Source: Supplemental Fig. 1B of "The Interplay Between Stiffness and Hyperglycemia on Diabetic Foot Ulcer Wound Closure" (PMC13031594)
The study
The authors culture adult human dermal fibroblasts on fibronectin-coated PDMS of about 57 kPa (normal plantar skin stiffness) or 90 kPa (diabetic stiffness), in normal (5.5 mM) or diabetic (11.1 mM) glucose. A 1 mm wide PDMS mask keeps a round area free of cells; lifting it off simulates wounding, and they test what stiffness and glucose do to the cells' behaviour.

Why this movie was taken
It is one of four wound-area movies, 1A to 1D, apparently one per condition. From the order in which the paper lists them, 1B is probably normal stiffness with diabetic glucose, but no label confirms this. Single phase-contrast view, 10x objective, no fluorescent marker. The white dashed line is the wound edge, defined in ImageJ to measure area. Time zero is about 2 h after mask removal. Seven frames, clock from 00:00 to 48:00 h, apparently 8 h apart. Scale bar 500 µm.

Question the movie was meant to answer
Does the area of the cell-free gap change over 48 h, and if so, how and at what pace?

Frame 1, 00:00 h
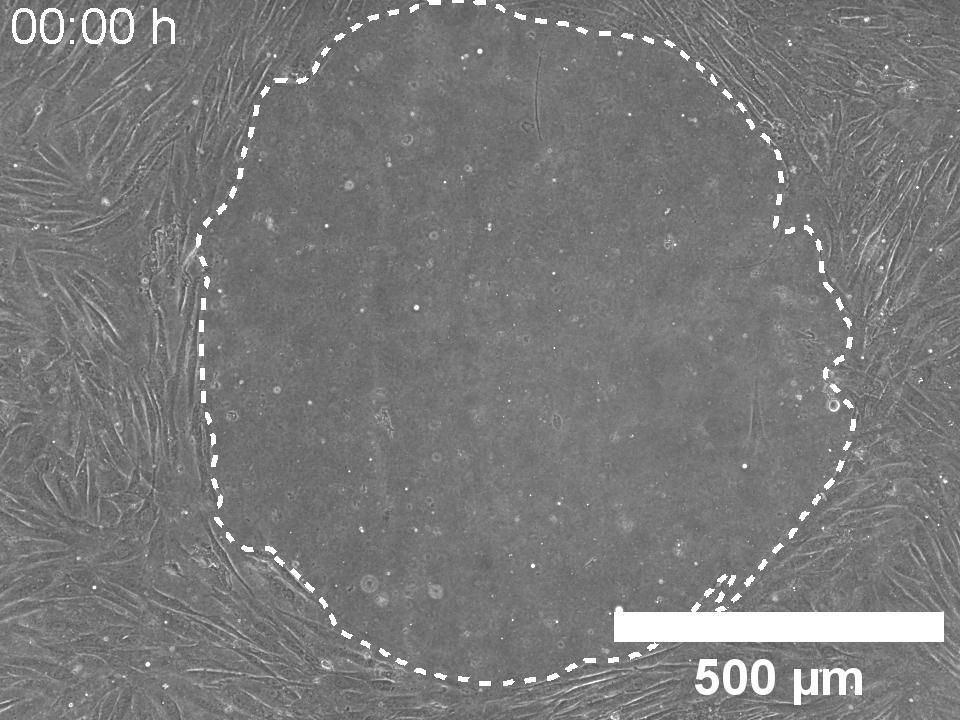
Adult human dermal fibroblasts, the cells that repopulate wounded dermis and rebuild its matrix, form a dense sheet around a circle of open, fibronectin-coated PDMS. They were kept off this circle by a mask rather than scraped away, so the edge cells are probably largely intact and respond mainly to free space. In other fibroblast cultures, edge cells bind fibronectin through integrins, extend lamellipodia by actin polymerization and pull forward with myosin. They usually migrate as loosely connected individuals, since they lack the tight junctions of an epithelium, and division can add cells behind them. Substrate stiffness acts on adhesion and contractility, and glucose on metabolism and oxidative stress; the experiment asks how these alter filling of the gap.

About 2 h after mask removal, the wound is still essentially fully open, roughly 1 mm across, close to the mask's size. The spindle-shaped fibroblasts are packed in locally aligned streams, and along much of the margin they lie parallel to the edge, probably an alignment imposed by the mask's wall. Few point inward, so directed invasion has barely begun. The slightly scalloped margin may reflect early protrusion or uneven mask contact. Faint streaks inside the gap could be stray thin cells or marks on the PDMS.

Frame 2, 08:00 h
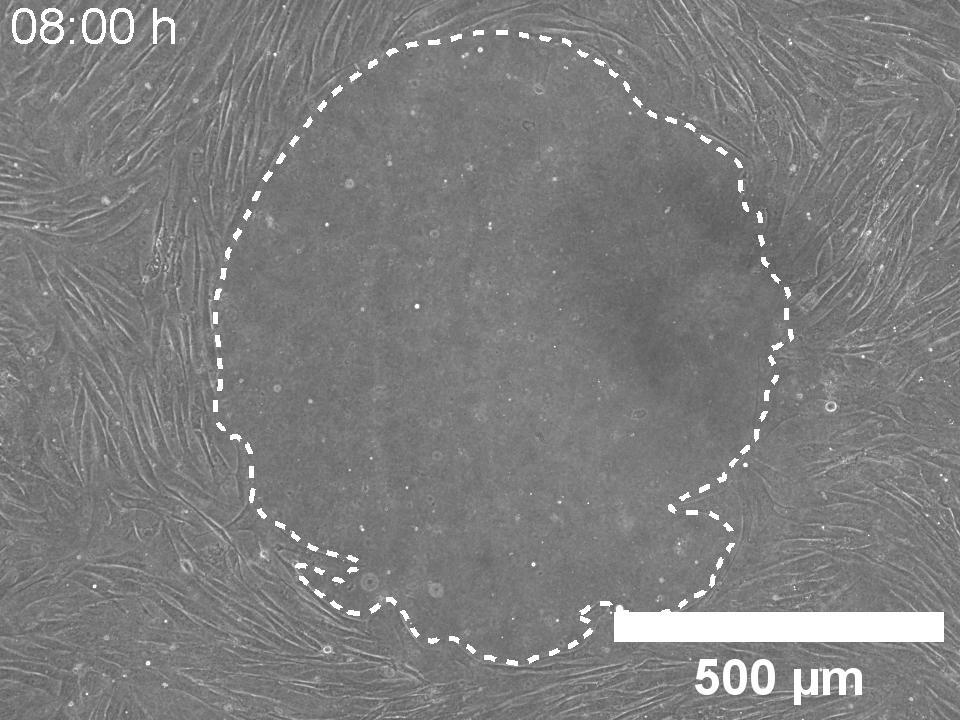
The fibroblasts have begun invading the gap, which has lost about 22% of its area (0.79 to 0.62 mm²). Specks on the PDMS have stayed put, and one ring-shaped particle that sat at the margin now lies about 90 µm behind it, so the edge really moved. Progress is uneven: that side advanced roughly 80-150 µm, or 10-19 µm/h, while the opposite flank, where cells still lie parallel to the margin, gained only about 15-30 µm in 8 h.

The fast flank began less tightly aligned with its edge than the rest, and as it advanced its cells swung from roughly 45-60° off the inward direction to about 15-40°. Loose initial order may have eased their exit, or crawling into free space may itself have turned them. Narrow points jut ahead along the lower margin, as expected of fibroblasts migrating semi-independently rather than as a taut epithelial front.

Integrin-based traction on fibronectin, steered by free space, probably drives this. I see no clear rounded dividing cells at the edge, though frames 8 h apart would miss most divisions. The long streaks inside the gap have vanished, so they were probably not permanent PDMS marks; loosely attached cells or fibres are possible.

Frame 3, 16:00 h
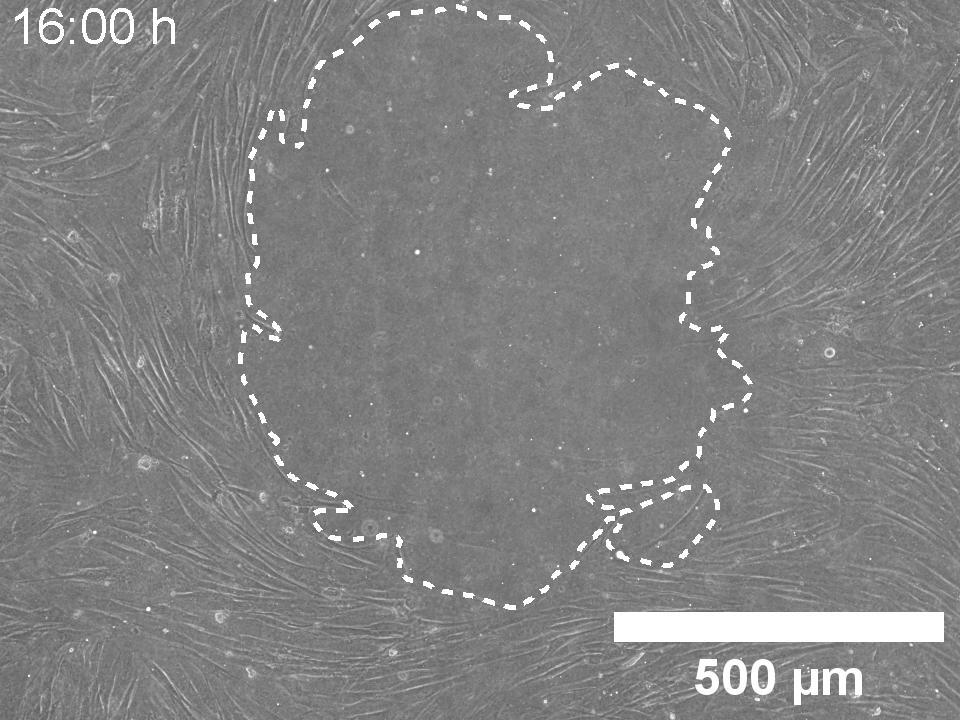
The fibroblasts keep migrating inward, now more as separate streams than as one front, but closure has slowed: the gap lost about 0.11 mm², against 0.17 mm² in the first 8 h, or another 17% of what was open. Judged against fixed specks, because the field shifted by about 80 µm, part of the flank where cells point radially inward gained up to about 150 µm, while adjoining stretches gained only about 20 µm. The flank of edge-parallel cells gained about 30-65 µm, more than before, yet the lowest margin did not measurably move. Pointing inward is therefore not enough to guarantee advance in this interval; local crowding, traction or hold by neighbours could decide which stretch moves.

Narrow tongues of one or a few cells reach in from several sides. One has met the lower margin and enclosed a small pocket, which already holds a thin elongated cell. Such bridging can subdivide a gap without an epithelial-type purse string. Division behind the edge may contribute, but these frames cannot separate it from migration.

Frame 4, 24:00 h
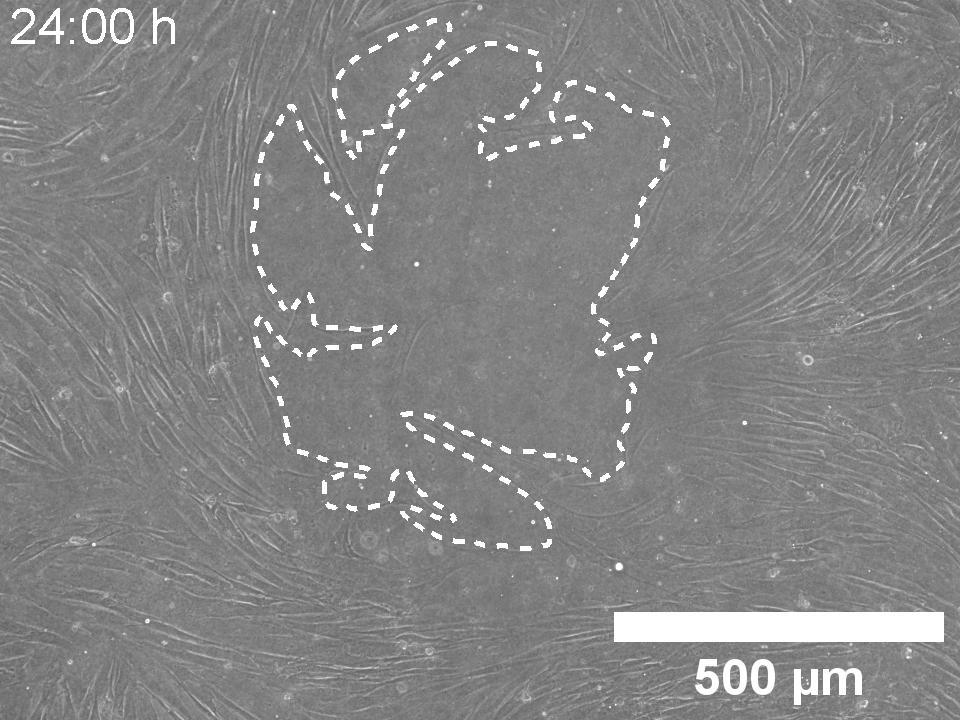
The fibroblasts now close the gap faster, removing 38% of what was still open, about 0.19 mm² against 0.11 mm² before. Measured from fixed specks, the radially aligned flank gained about 85-165 µm and the previously stalled lowest margin about 95-110 µm. Upper edge-parallel cells opposite the fast flank gained only about 5-15 µm, but a narrow stream from their flank reached about 175 µm inward. Since cells along the lowest margin also lie mostly parallel to the edge, orientation can be only part of what sets local speed. The longest tongue, along the lower side, extended roughly 300 µm, probably a chain of cells.

Cells filled the small enclosed pocket, while tongues begin to partition new ones, so spread-out fibroblasts invade and the space between them fills behind. A lone thin cell already lies inside the outlined gap, so the outline slightly overstates cell-free area.

The ring-shaped particle behind the fast flank, which had stayed put since 00:00 h, moved about 30 µm inward relative to fixed specks. It may have been carried by following cells or pushed by division, but it is one particle and could simply have come loose.

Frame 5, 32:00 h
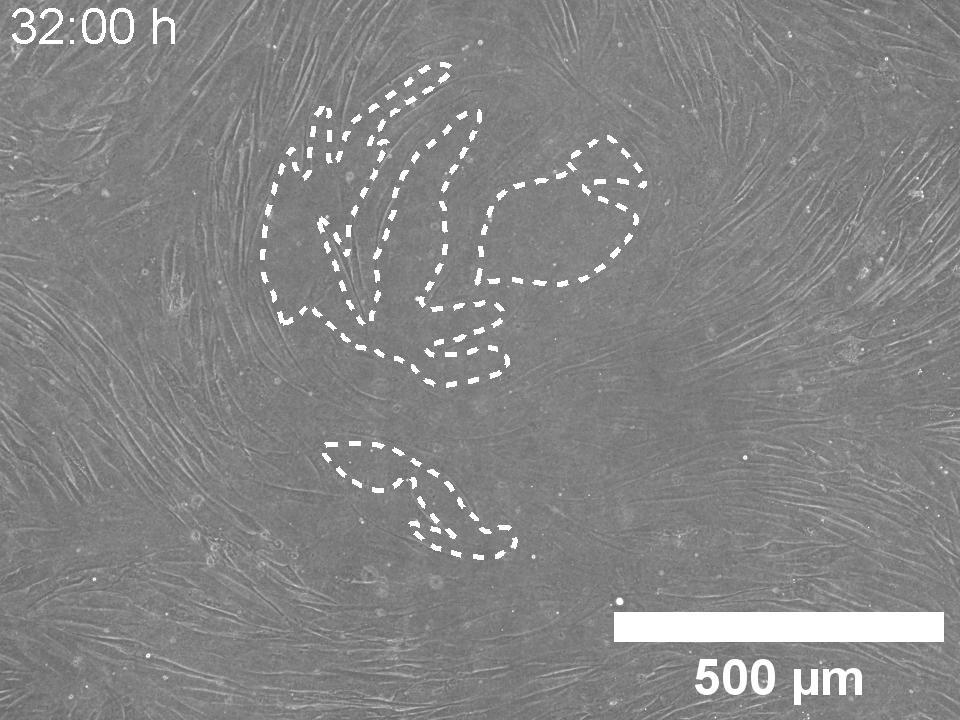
Fibroblasts from opposite flanks have met across the middle, breaking the gap into separate pockets and removing about 59% of the area still open. The absolute loss, about 0.19 mm², matches the previous interval, so the rise in fraction does not mean that closure sped up.

Measured against fixed specks (the field shifted about 50 µm), advance on the radially aligned flank was split: its middle gained at least 150-190 µm, its long cells now running into streams from the far side, while its upper part gained only about 20-65 µm. Opposite, the upper edge-parallel cells gained only about 15 µm. Yet the lower margins, where many cells had also lain along the edge, closed fastest, so edge orientation no longer tracks local speed. Meeting streams and short distances across narrowed spaces probably matter more now.

The long lower tongue seen at 24 h has been absorbed into the bridge, and an upper tongue extended only about 60 µm, so most closure came from cells filling around and between tongues. The site of the lone cell seen at 24 h now lies at the bridge's margin, but that cell cannot be picked out. The bridge is faint, probably from thinly spread cells, making its outline uncertain. Division could add cells, but none is clear.

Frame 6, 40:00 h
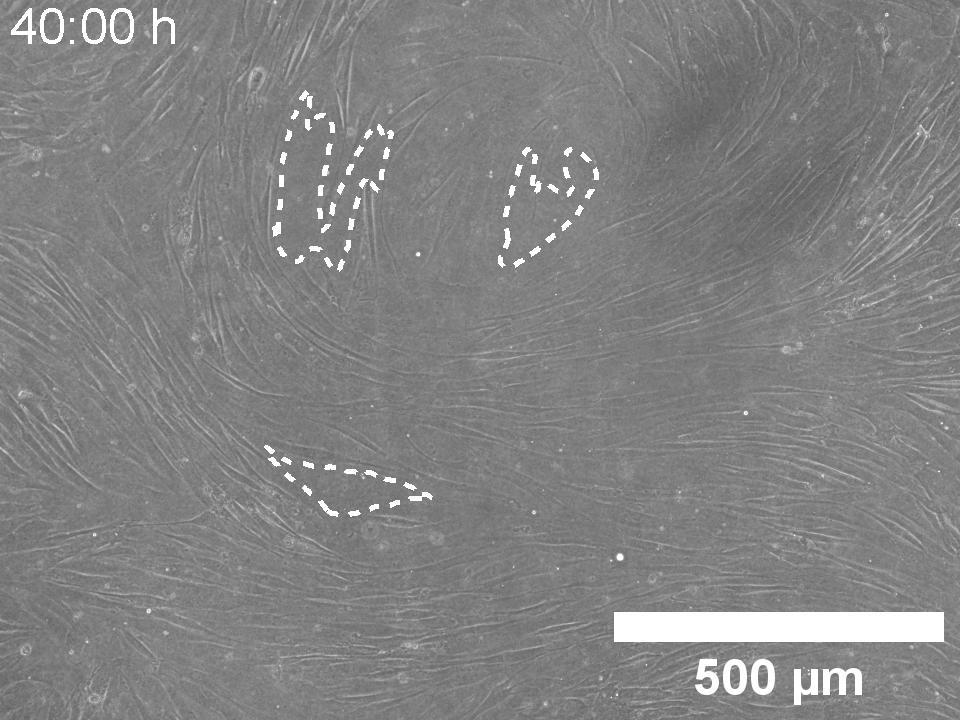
The fibroblasts have nearly closed the gap, covering by eye about two thirds of what was still open; perhaps 5-6% of the starting area remains. The absolute area gained is smaller than in the previous interval, probably because less free edge remains, not necessarily because cells crawl more slowly.

The once-faint central bridge now holds long, aligned cells joining opposite flanks in one curved stream, confirming real coverage. Such nematic ordering, known in crowded fibroblast cultures, probably comes from contact guidance between neighbours. Measured from fixed specks (the field shifted about 65 µm), the edge-parallel flank gained only about 20-30 µm, and a pocket persists beside it; cells on the radial side advanced about 30-60 µm into theirs.

The lower pocket lies mostly where cells were outlined as present at 32 h, and one upper pocket extends about 40 µm beyond its old outline. Thin cells may have pulled away, but inconsistent tracing of faint edges is likelier.

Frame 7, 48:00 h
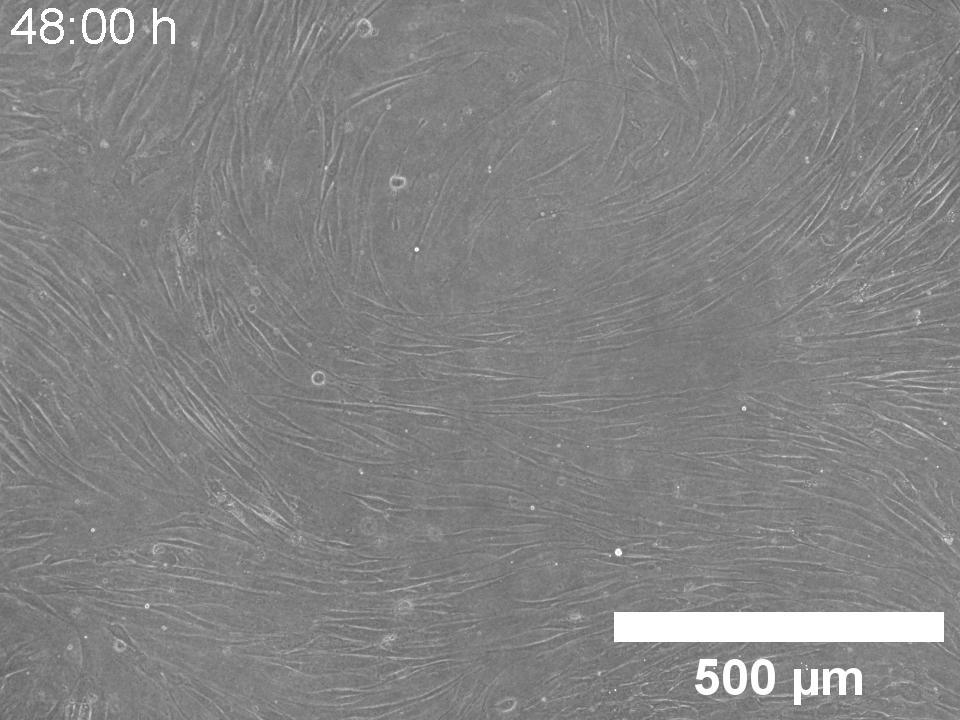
The fibroblasts have finished closing the gap as outlined: no wound edge is drawn, and elongated cells now run through or along the last pockets. Coverage is least certain in the upper pocket nearer the radial flank, where a long cell crosses the top but the interior shows little cell texture; cells are probably thinly spread there, though a small bare patch cannot be excluded. The fixed specks barely shifted, so the cells moved in rather than the view moving away, though 8 h sampling hides when filling ended.

Closure did not run at one pace: about 2.7% of the starting area per hour at first, 1.7% from 8 to 16 h, a peak near 3% from 16 to 32 h, then 1.3% and at least 0.7% as free edge ran out. The outline was lost between 40 and 48 h. The cells remain aligned in curved streams sweeping around the upper former gap, a swirl probably sustained by contact guidance between neighbours.

A few bright, rounded bodies about 20-25 µm wide are present, two of them new over the former gap. They could be dividing cells or detached or dying ones, so the contribution of division stays unresolved. This movie alone cannot show how stiffness or glucose set the pace.

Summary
Adult dermal fibroblasts close the gap by crawling into free space. They do so as loosely connected, elongated cells rather than as a taut epithelial front. In other cultures this depends on integrin adhesion to fibronectin, actin protrusion and myosin traction; none of these is visible here.

At 00:00 h, cells lay largely parallel to much of the margin of a gap about 1 mm wide. By 08:00 h the front had advanced unevenly, fastest where cells were least aligned with the edge, and those cells had turned inward. By 16:00 h closure had slowed and narrow tongues of cells projected from several sides. At 24:00 h the pace had recovered: tongues were partitioning the gap while cells filled in between and behind them. At 32:00 h opposite flanks met across the middle through a faint bridge, which by 40:00 h held long, aligned cells. Only small pockets then remained, one beside the slow, edge-parallel flank. At 48:00 h no edge was outlined and curved streams crossed the former gap. Division may have helped, but the movie cannot separate it from migration.

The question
Yes. The outlined cell-free area falls in every interval, from 0.79 mm² to none. Of the starting area, 78% remains at 08:00 h, 65% at 16:00 h, 40% at 24:00 h, 16% at 32:00 h and 5-6% at 40:00 h, with none outlined at 48:00 h. Closure averages about 2% of the starting area per hour, but the pace varies: 2.7, 1.7, 3.1, 3.0, 1.3 and at least 0.7% per hour in successive intervals. It thus starts briskly, dips, peaks from 16:00 to 32:00 h, then slows as free edge runs out.

The movie answers clearly whether the area changes, and well at what pace until 32:00 h. Faint, inconsistently traced edges at 32:00-40:00 h and 8 h sampling blur the late rates and end time. Two companion wounds (1A and 1C) had no outline left by 40:00 h, while 1D still had two small ones at 48:00 h. With one wound per movie and this one's condition unconfirmed, that cannot show effects of stiffness or glucose.

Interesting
Loose alignment may help cells leave the edge first. Along the margin, cells less parallel to the edge at 00:00 h advanced further by 08:00 h (rank correlation about 0.8), and by 24:00 h the fast flank had gained about 290 µm along one line against 75 µm opposite. However, the fast flank was disordered, not radial, at the start; its inward alignment arose as it advanced. Orientation at 08:00 h did not predict the next interval, nor at 24:00 h the one after. Confidence is moderate for the first 8 h and low later; local density could also differ. Grooved substrates could impose either orientation at matched density.

Cells behind the edge may flow inward. A ring-shaped particle behind the fast flank sat still for 16 h, moved about 30 µm toward the gap by 24:00 h and could not be found there at 32:00 h, so it may simply have come loose. Confidence from this movie is low. The paper's nuclear-tracking movie 2B, with frames 10 min apart, does show nuclei following leaders inward in another wound. A division blocker could separate migration from crowding, but mitomycin C halted human dermal fibroblast migration as well in one study (PMC7529912), so division would need to be scored directly.

The closed gap keeps a swirl. At 48:00 h, curved streams sweep around its upper part. The swirl is clear, but its cause and persistence are not; merging flanks and contact guidance probably made it. It might template curved matrix. Longer imaging, orientation mapping and collagen or fibronectin staining would test this.

